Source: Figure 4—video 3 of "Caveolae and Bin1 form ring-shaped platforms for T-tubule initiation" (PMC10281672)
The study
T-tubules are invaginations of the muscle cell's plasma membrane. The authors use light and electron microscopy on cultured human and mouse myotubes to test what caveolae, caveolin-3 and the membrane-curving protein Bin1 do in T-tubule formation.

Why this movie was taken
It is part of the live imaging of Bin1, alongside similar movies of caveolin-3-GFP. Human myotubes, differentiated 7 to 9 days, express Bin1-GFP (green; shows where the tagged Bin1 is) and are filmed at the cell surface at 37 °C. No other marker is shown. Spinning-disk microscope with a super-resolution module, 100x objective, single panel, one frame every 10 s; no clock is printed. The file has about 113 distinct images among 270 frames, so some are repeated. Scale bar 1 µm. Videos 3 and 4 share a caption and correspond to Figure 4C and D; which panel this file matches is unsure.

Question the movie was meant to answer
How are Bin1-GFP structures at the myotube surface shaped, and do their shape, position or extent change over time?

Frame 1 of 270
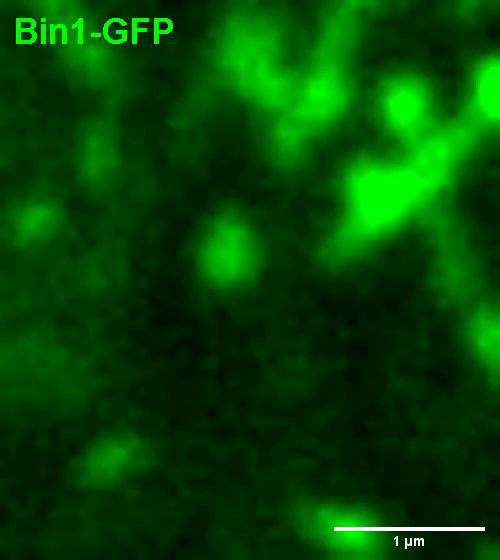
The myotube is at the stage when a muscle cell begins building T-tubules, the plasma-membrane invaginations that in mature muscle carry the action potential inward to the calcium-release sites. Bin1 is one of the proteins thought to shape them. From other work, its N-BAR domain forms a curved dimer that binds and bends membrane, and the muscle isoform carries an extra motif that favours PI(4,5)P2, so Bin1 can assemble into a scaffold that holds membrane as a tubule. Caveolae and caveolin-3 are proposed partners, but only Bin1-GFP is visible here. The movie tests whether these surface assemblies are fixed platforms or whether they remodel and extend.

At the start, Bin1 is already concentrated at discrete sites over a weak, diffuse background. Some are isolated puncta roughly 0.3–0.4 µm across. Others form a connected assembly: a dense body about half a micrometre wide tapers at one end and continues at the other as an arm toward a neighbouring bright site, with a round punctum touching its flank and a fainter branch leaving it. The arms are probably Bin1-coated tubules, though closely packed puncta could blur into the same shape, and signal saturation would hide any hollow centre in the dense body.

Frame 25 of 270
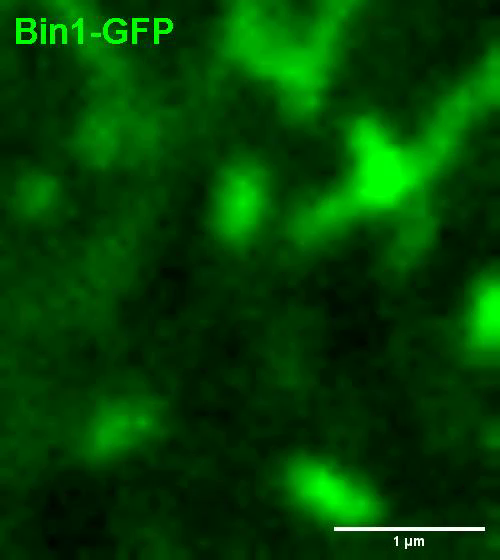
The Bin1 assembly is remodelling rather than holding one shape. The punctum on its flank disappears as a separate object while the adjoining arm brightens, which suggests it was absorbed, although it could have left the focal plane. Bin1 signal then spreads into a compact body well over half a micrometre wide, before abruptly shrinking to a small node with arms radiating from it. The fainter branch toward the neighbouring site has been reduced to a short stub.

Isolated puncta persist through this collapse and mostly share a slow drift, so bleaching or a general focus shift is unlikely to explain it. Probably membrane and its Bin1 coat redistributed or folded out of the optical section, uncovering tubular arms that the dense body had hidden; new growth of those arms is not shown.

Near the scale bar, a second punctum appears beside an existing patch and the pair becomes a short rod. This fits Bin1 sites joining or elongating into a tubule, but a tubule tilting into view would look similar.

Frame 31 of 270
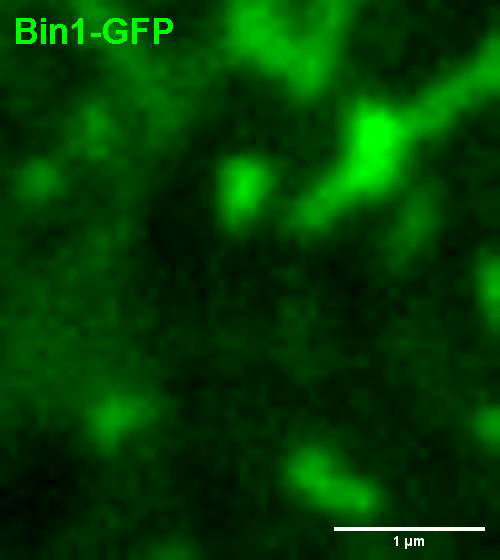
The Bin1 assembly keeps its connected, tubule-like layout while its junction is rearranged. The compact node with radiating arms becomes an elongated body, and its short upper projection is no longer distinct, probably because Bin1-coated membrane has filled in or folded along that side. The long arm now joins near the body's far end, and the opposite arm runs into its other end, so the attachment point has shifted by more than the roughly 0.1 µm drift shared by isolated puncta. The faint stub now lies apart from the body, consistent with severing, loss of Bin1 from a thin neck, or a link that has left the focal plane.

The rod near the scale bar dims and bends, with two lobes visible again. This weakens the idea that the pair fused completely; a flexible tubule or two adjoining Bin1 sites fits better. Because the main assembly stays bright, uniform bleaching is unlikely, but local tilt or partial Bin1 loss remains possible.

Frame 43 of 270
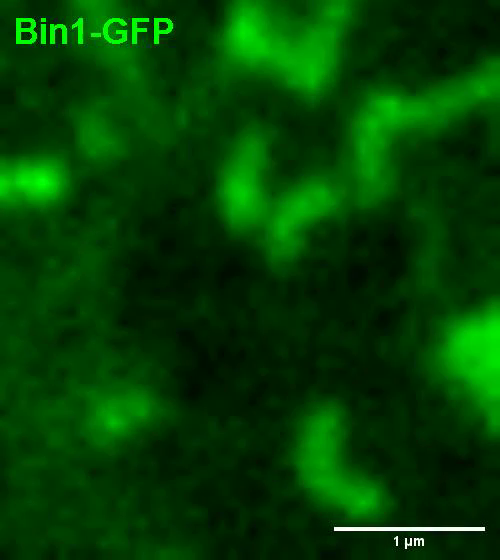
Bin1 now forms a clear, long tubule, but it is short-lived. The bright body shrinks as a straight process about 1.3 µm long appears from it, leaving the older side arm as a short branch. This is probably Bin1-coated membrane drawn out of the body, though a tubule swinging into focus would look alike. The process is then lost: only a stub hangs below the bent long arm, and the side arm lies apart as a curved fragment. Scission, retraction, coat loss or tilting out of the section could each explain this. A large Bin1 body also appears at the edge of the field near the lost tip, but no transfer between them is seen.

Elsewhere, the isolated punctum near the fragment lengthens into a rod, and the left-hand punctum brightens and elongates. The rod near the scale bar becomes a continuous L, favouring a flexible tubule over two adjoining sites. With gains and losses side by side, a uniform focus shift is unlikely.

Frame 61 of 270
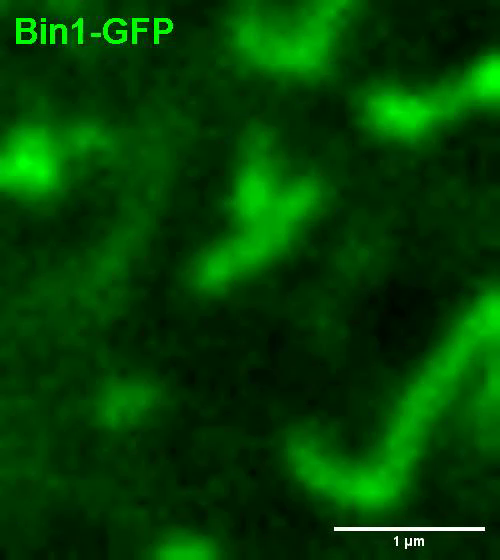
Bin1-coated membrane is now building a longer connected network. The large Bin1 body at the edge of the field gives way to a tubule of just under 1 µm, whose tip then advances in steps to the short rod near the scale bar. The two become one continuous hook, with about 1.5 µm of straight shaft in view. A body shrinking as a tubule appears repeats the earlier pattern, so dense bodies probably store folded membrane and Bin1 that can be drawn out. Stepwise tip advance favours extension over tilt, but continuous signal does not prove joined lumens.

Elsewhere, the curved side-arm fragment straightens, lengthens and meets the neighbouring rod as a Y, which persists while shortening slightly. The fragment therefore outlasted its separation from the main assembly. The long arm's lower stub is lost as its end condenses into a bright knob, perhaps by retraction. A punctum between these structures comes and goes, probably crossing the focal plane.

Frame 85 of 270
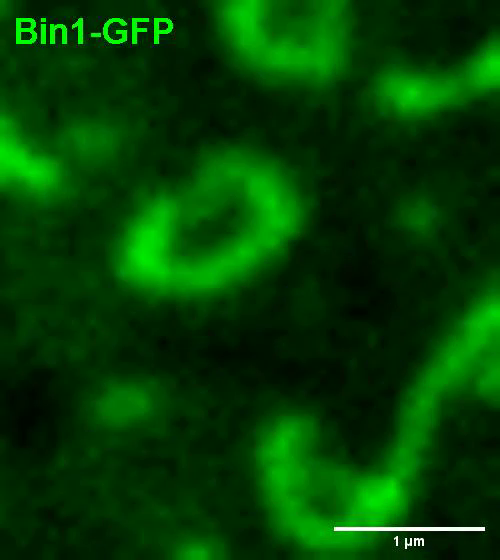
Bin1 assemblies are now curving into rings, and the process is visible step by step. The Y loses its outer prong and becomes a bent rod, then an open C. One end next hooks inward, and the structure finishes as an almost closed ring about 1.2 by 0.9 µm, faint on its upper side. Its traceable length rises from roughly 1.5 to over 2 µm, so bending alone does not explain it. Probably Bin1-coated membrane extended or recruited more Bin1, though hidden segments could have entered the focal plane.

The hook near the scale bar sprouts a second prong at its bend. The prongs meet around a narrow hollow, which then opens into a wider loop with a free tip, while the long shaft persists. At the field edge, Bin1 also outlines a U around a hollow, perhaps part of another ring.

The earlier dense bodies may therefore have been tight, unresolved rings rather than folded membrane. Whether tubules grow from these rings is not yet shown.

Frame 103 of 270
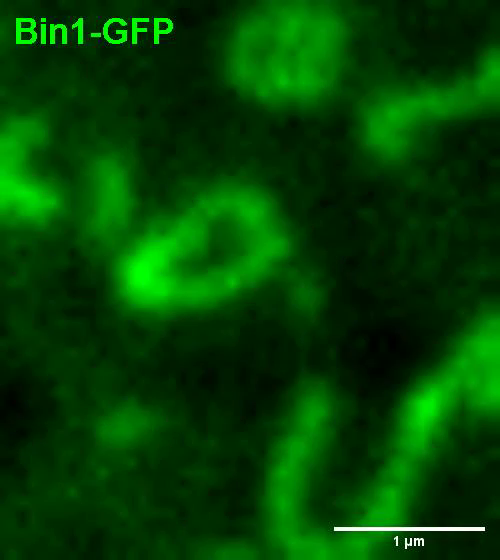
Bin1 assemblies now close, tighten or reopen, so curving is not a one-way path to a ring. The central C seals first: Bin1 fills the gap on its faint side and concentrates where the ends meet. The ring persists but its hollow narrows, probably as its ends overlap or the tubule slides along itself; joined membranes are not shown.

The field-edge U now proves to be part of a ring. Its upper rim comes into view, and drift then brings the whole outline, about 0.75 µm wide, inside the field, so the U need not have closed by bending. In the same step its rim dims slightly and its hollow nearly fills, leaving a disc. This supports some dense bodies being unresolved rings, although a tilted ring or one leaving focus would look similar.

The loop near the scale bar loses its bright knot and opens into a deep U. Its free tip then advances roughly 0.3 µm in a late step, against a shared drift, consistent with tubule extension. Smaller changes at other sites (a forked left-edge assembly, a punctum becoming a rod, a long-arm end that bends) show remodelling is local and unsynchronised.

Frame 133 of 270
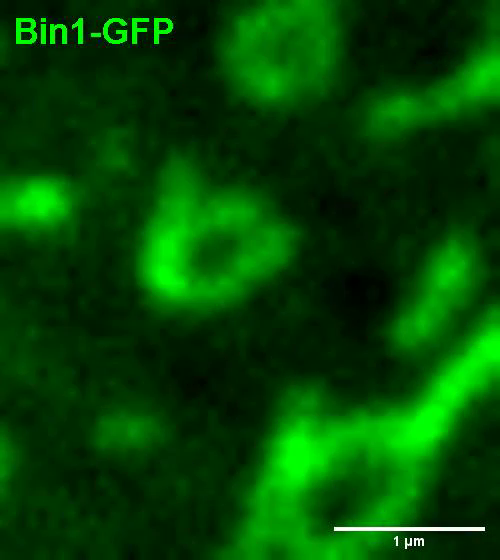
Bin1-coated tubules are now branching and connecting into a mesh. The U's free prong first advances about 0.45 µm, while Bin1 gathers in a knot on the opposite shaft. A side branch then appears from that knot within a single 10 s step, already reaching almost to the prong. The knot dims but the branch tip hardly moves until the last small gap fills and closes a loop. Meanwhile the prong withdraws and loses all the length it had gained, and the bridge and its junctions brighten. This order suggests that Bin1 enrichment marks a branching site, and perhaps supplies coat to the new tubule. Because the branch is not seen at shorter lengths, fast outgrowth cannot be told from a tubule tilting into focus or gaining its coat, and lumen fusion remains unproven.

The central ring persists and finally sprouts a short prong from its thick side. This is the first sign that a ring can give rise to a tubule, although an overlapping end could have lifted free. The field-edge disc regains a faint hollow, strengthening its reading as a ring. Beside the shaft, a new punctum becomes a rod about 0.7 µm long, while the left-edge fork loses its upper arm, so local gain and loss continue together.

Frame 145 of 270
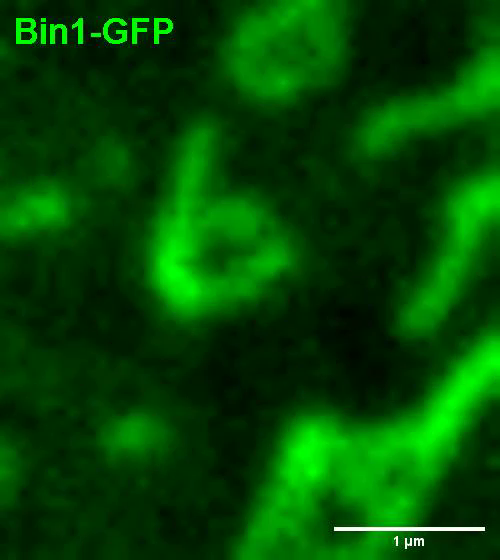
The central ring now gives rise to a clear tubule. Its short prong barely changes at first, then lengthens late, by about 0.3 µm over the whole interval, into a thin, straight process, well beyond the shared drift. The ring is not visibly spent in making it: the upper rim stays about as bright, the hollow narrows only slightly, and the ring's Bin1 signal dips but recovers to nearly its starting level while the prong's signal roughly triples. Bin1, and probably membrane, therefore seem to be added to the assembly as the tubule extends, rather than simply moved out of the ring. This strengthens the idea that rings can be starting points for tubules, though tilt into focus could contribute.

Beside the shaft, the rod keeps its near end while its far end first meets Bin1 at the field edge, then resolves into a bent tubule with over 1 µm in view. Extension and joining are both possible.

The mesh also remodels: the prong's tip stub merges into a rounded knot, the bridge dims and broadens, and Bin1 crosses part of the loop, perhaps as a new strand subdividing it. The left-edge assembly dims late, so gains elsewhere are not a general brightening.

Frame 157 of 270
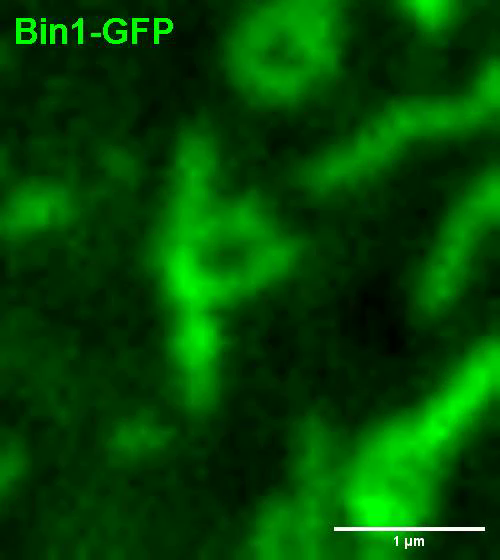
The central ring now gives rise to a second Bin1-coated tubule, this time from the side opposite the first prong. It is already about 0.5 µm long when first seen, then reaches roughly 0.7 µm and thins at its tip, while nearby puncta barely move. The two prongs align into a nearly straight tubule of almost 2 µm with the ring still on its flank, so a ring can probably serve as a lasting platform for repeated outgrowth rather than being used up. The first appearance is too abrupt to exclude tilt.

The mesh, by contrast, proves reversible. The bridge breaks, leaving the prong apart to dim and fragment; the shaft's end appears as a ring, then fills into a bright, dense body. This directly supports dense bodies being tightened rings, though overlap in focus could also hide the hollow. The field-edge disc meanwhile reopens its hollow, and the tubule beside it extends about 0.4 µm late in the interval, so these changes remain local.

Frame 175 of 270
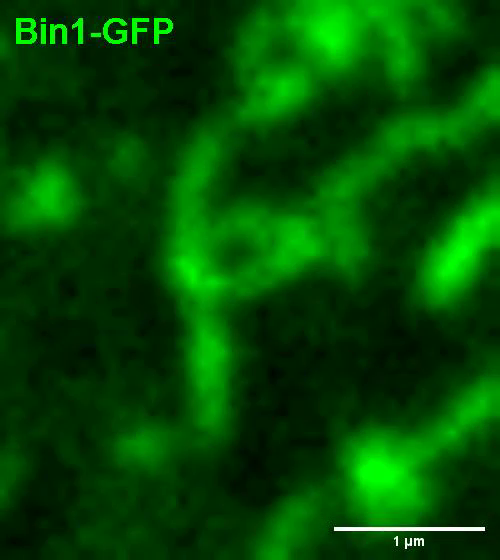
The central ring now gives rise to a third Bin1-coated tubule, and this one links to another structure. Its corner facing away from the two aligned prongs lengthens by roughly 0.3 µm into a short process, more than the isolated puncta shift. The tubule beside the field-edge ring then bends toward it, and Bin1 signal fills the roughly half-micrometre gap in one abrupt step. The contact persists while Bin1 concentrates at the ring's corner. Outgrowth before contact supports rings as lasting platforms from which a network can be assembled, although the bridge could have tilted into focus and joined lumens are not shown.

The field-edge ring gathers Bin1 in a knot on its lower rim, then loses its closed outline as a bright body and a new arm appear alongside. The central ring's upper prong curves to nearly meet that knot. The dense body near the scale bar becomes a bright crescent, then a compact knot as its shaft dims, perhaps because coated membrane shifts between them. Rings therefore remain variable in fate.

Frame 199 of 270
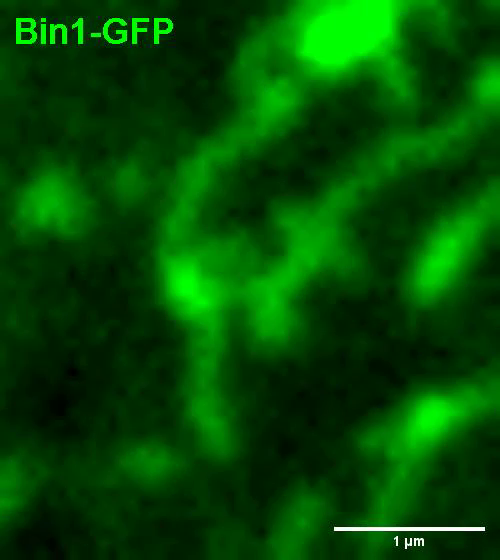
Bin1-coated tubules now close a large mesh, then partly dismantle it, so linking remains reversible. The central ring's upper prong becomes continuous with the field-edge assembly, while an arm from that assembly advances about 0.3 µm to meet the neighbouring tubule in a Y. The Y persists for a while, then the arm is reduced to a stub as its parent body brightens to saturation. Coated membrane was probably drawn back into the body, though scission or tilt could also break the link.

The central ring, durable until now, thickens along its lower side, dims along its upper rim and opens. Its far wall lines up with the tubule it contacted and ends in a knob, as if the ring had been partly unwound into the network. That tempers its reading as a lasting platform.

The dense body near the scale bar becomes two-lobed, then elongates, and finally a bright junction with a long process and a short stub remains. These intermediates favour a folded or coiled tubule unfolding.

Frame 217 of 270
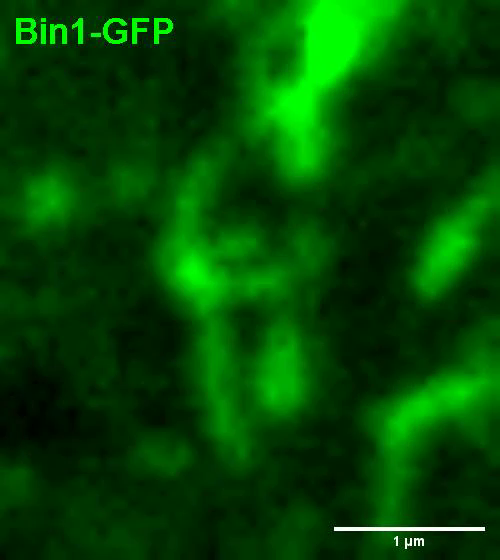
The network around the central assembly is now coming apart, and by a different route from earlier losses. The tubule linking it to the field edge fades in place: its junction dims first, then about 1.3 µm of shaft drops to a faint trace within 10 s and is nearly lost. No tip is seen drawing back, so Bin1 coat loss or sinking out of the optical section is more likely than retraction. The neighbouring rod stays bright, which argues against a general focus shift or bleaching.

The upper prong's link to the field-edge body also fades, but less completely: the prong keeps a curved shaft, with a faint trace still spanning the gap, so the tubule may be uncoated there rather than cut. That body narrows and sends out a thick process whose tip advances about 0.35 µm, probably Bin1-coated membrane released from its store.

The central assembly's knob lengthens to a rod of about 0.7 µm beside the lower prong, then separates as a shorter, thicker piece, consistent with outgrowth followed by scission or loss of a thin neck. The bright node keeps two faint strands around a small hollow, so it survives as a reduced hub. Near the scale bar, the stub merges into a smooth bend.

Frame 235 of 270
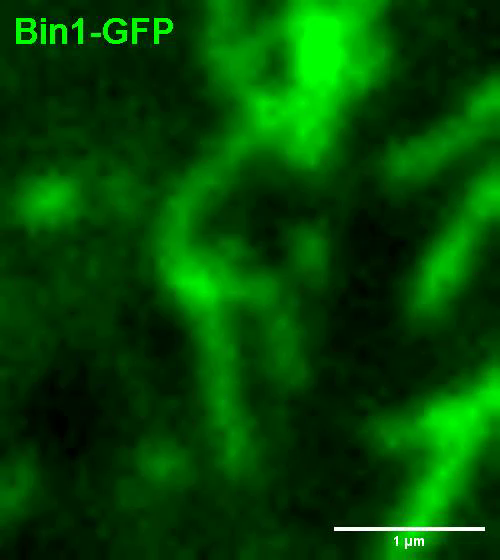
The Bin1 network is relinking, and one lost tubule reappears along its old course. A tubule of about 0.8 µm shows up suddenly beside the neighbouring rod, following almost exactly the outer part of the path on which the earlier link to the field edge had faded. Its growth is not seen, so recoating of a tubule that had persisted unseen, or its return to the optical section, is more likely than a new tubule growing by chance on the same line.

The central assembly's upper prong shows no steady advance either: the faint trace across its gap disappears, then the prong abruptly becomes continuous with the field-edge body, whose saturated core narrows as coated arms around a hollow become clearer. Fast extension, recoating or tilt could each restore the link. The separated piece shrinks and is succeeded by a thin arm bending down from the node, which weakens permanent scission as the explanation for its earlier separation.

Near the scale bar, the bent tubule brightens along its shaft and straightens across its corner. Its junction moves about 0.35 µm, while the tip of a new side branch stays near the old corner. The branch was therefore probably drawn out as the tubule slid away from an anchored point, under tension, rather than by tip outgrowth. The junction then thickens with Bin1 as the branch thins.

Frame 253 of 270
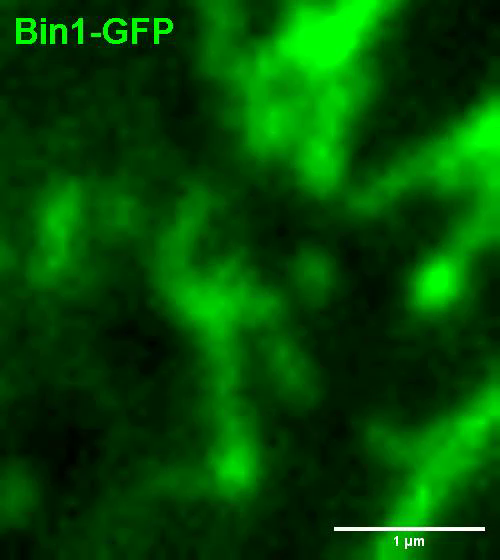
Bin1-coated tubules are exchanging partners: one link is lost while a new tubule grows toward the same assembly. The tubule that appeared suddenly beside the neighbouring rod now advances in visible steps by about 0.35 µm toward the field-edge body, roughly twice the nearby punctum's shift, and stops just short of contact. It brightens along its shaft as it lengthens, so outgrowth with Bin1 recruitment fits better than tilt alone. Meanwhile, the central assembly's restored upper link thins, then breaks, leaving a curved stub. Scission or local coat loss could explain that.

The neighbouring rod condenses its end into a bright knob as the adjoining shaft dims, suggesting Bin1-coated membrane shifts toward the tip. The lower prong also gains a terminal knob, as the punctum beside it stretches and fades into a faint connecting strand, perhaps by merging.

Farther away, the left-hand punctum elongates stepwise into a rod of about 0.6 µm. Near the scale bar, the junction loses its Bin1 knot and shifts along the shaft while the branch tip moves little, consistent with an anchored tip.

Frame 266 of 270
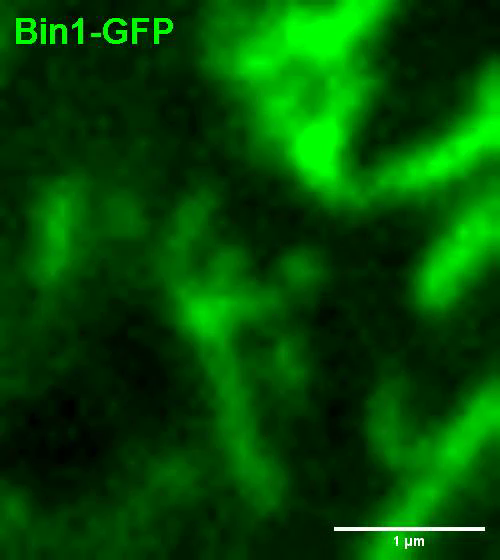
The Bin1-coated tubule that had stopped just short of the field-edge body now completes the link, then Bin1 concentrates at the join. The gap fills first and the contact persists; only later does a saturated knot form at the body's corner, as a hollow behind it becomes clearer. Visible advance before contact supports tip outgrowth, though membrane fusion remains unproven. The tubule's connection to the neighbouring rod also dims late, so it has probably exchanged partners again.

The rod's terminal knob spreads into an evenly bright shaft with little tip advance, suggesting such knobs are reversible stores of coat and membrane. The central assembly's lower prong likewise loses its knob, then swings and extends its tip by about 0.25 µm, while its faint side strand detaches.

Near the scale bar, the branch curves into a hook and its tip shifts about 0.35 µm, so any earlier anchoring was temporary at most.

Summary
In this myotube, Bin1 probably coats curved membrane tubules that keep lengthening, bending, joining and coming apart. The file holds 45 distinct images, each shown six times; at 10 s per image the movie spans about 7.3 min, so these changes are fast.

Bin1 begins as puncta and one dense connected assembly (frame 1). By about 1.7 min (frame 61) it forms a hooked tubule with about 1.5 µm of shaft and a separate Y. By about 2.3 min (frame 85) the Y has curved into a nearly closed ring, gaining length and almost doubling its Bin1 signal; it seals by frame 103. The ring then puts out a prong, clear at about 4 min (frame 145), followed by two more by frame 175 (about 4.8 min), while a mesh near the scale bar forms and breaks. At about 5.5 min (frame 199) the ring has opened into a linked network. Links are later lost, then partly remade, some along their old course and some with new partners (frames 217–266). Neighbouring sites often change in opposite directions and the background does not fall, so focus drift or bleaching alone cannot explain the remodelling.

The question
Bin1-GFP structures are puncta, dense bodies, rods, hooks, branched tubules and rings about 1 µm across. They clearly change in shape, position and extent. Frames 61–103 show a Y becoming a ring; frames 133–175 show tubules extending from it; frames 199–266 show links lost and remade. Tips seen at successive positions (the ring's prongs at frames 133–157, the relinking tubule at frames 235–253) support real extension, typically 0.1–0.2 µm per 10 s. Other tubules, including the mesh's cross-bridge, appear at almost full length within one image and could have tilted into focus or gained their coat.

The movie answers the question clearly for dynamics, but only partly for structure. Without a membrane marker, it does not show whether tubules open to the surface or share lumens. It cannot test caveolin-3's role.

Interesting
1. One ring gave rise to three tubules, then opened (frames 133–199). While the first two tubules formed, ring and prongs together gained Bin1 and the ring lost only about a tenth of its signal, which fits a platform that recruits coat better than a coil that simply unwinds; the later opening still allows unwinding. In the companion Bin1-GFP movie, a C likewise closes into a ring that then sends out a tubule of about 1 µm. A commentary on the same study, so not independent evidence, describes rings with several tubular extensions by electron microscopy (PMC10281668). I am moderately sure of the outgrowth and unsure of the mechanism. Fast volumetric imaging with a membrane dye, followed by correlative electron microscopy, would separate these.

2. Bin1 knots mark sites where branches appear or links form, and often shrink as a neighbouring tubule lengthens or brightens (frames 103–133, 253–266). They may be reversible stores of coat and membrane. Confidence is low to moderate, because folded tubules would also look bright. Photoactivating Bin1 in a knot and following it into the branch would test this.

3. One long link faded in place without visible tip retraction, mostly within 10 s (frames 199–217), and a tubule then reappeared suddenly along the outer part of the same path (frames 217–235). Bin1 may leave and recoat a persisting tubule. The shared path makes severing and chance regrowth unlikely, but sinking out of focus and returning fits too, so confidence is low to moderate. Imaging Bin1 with a plasma-membrane marker in three dimensions would show whether membrane remains.

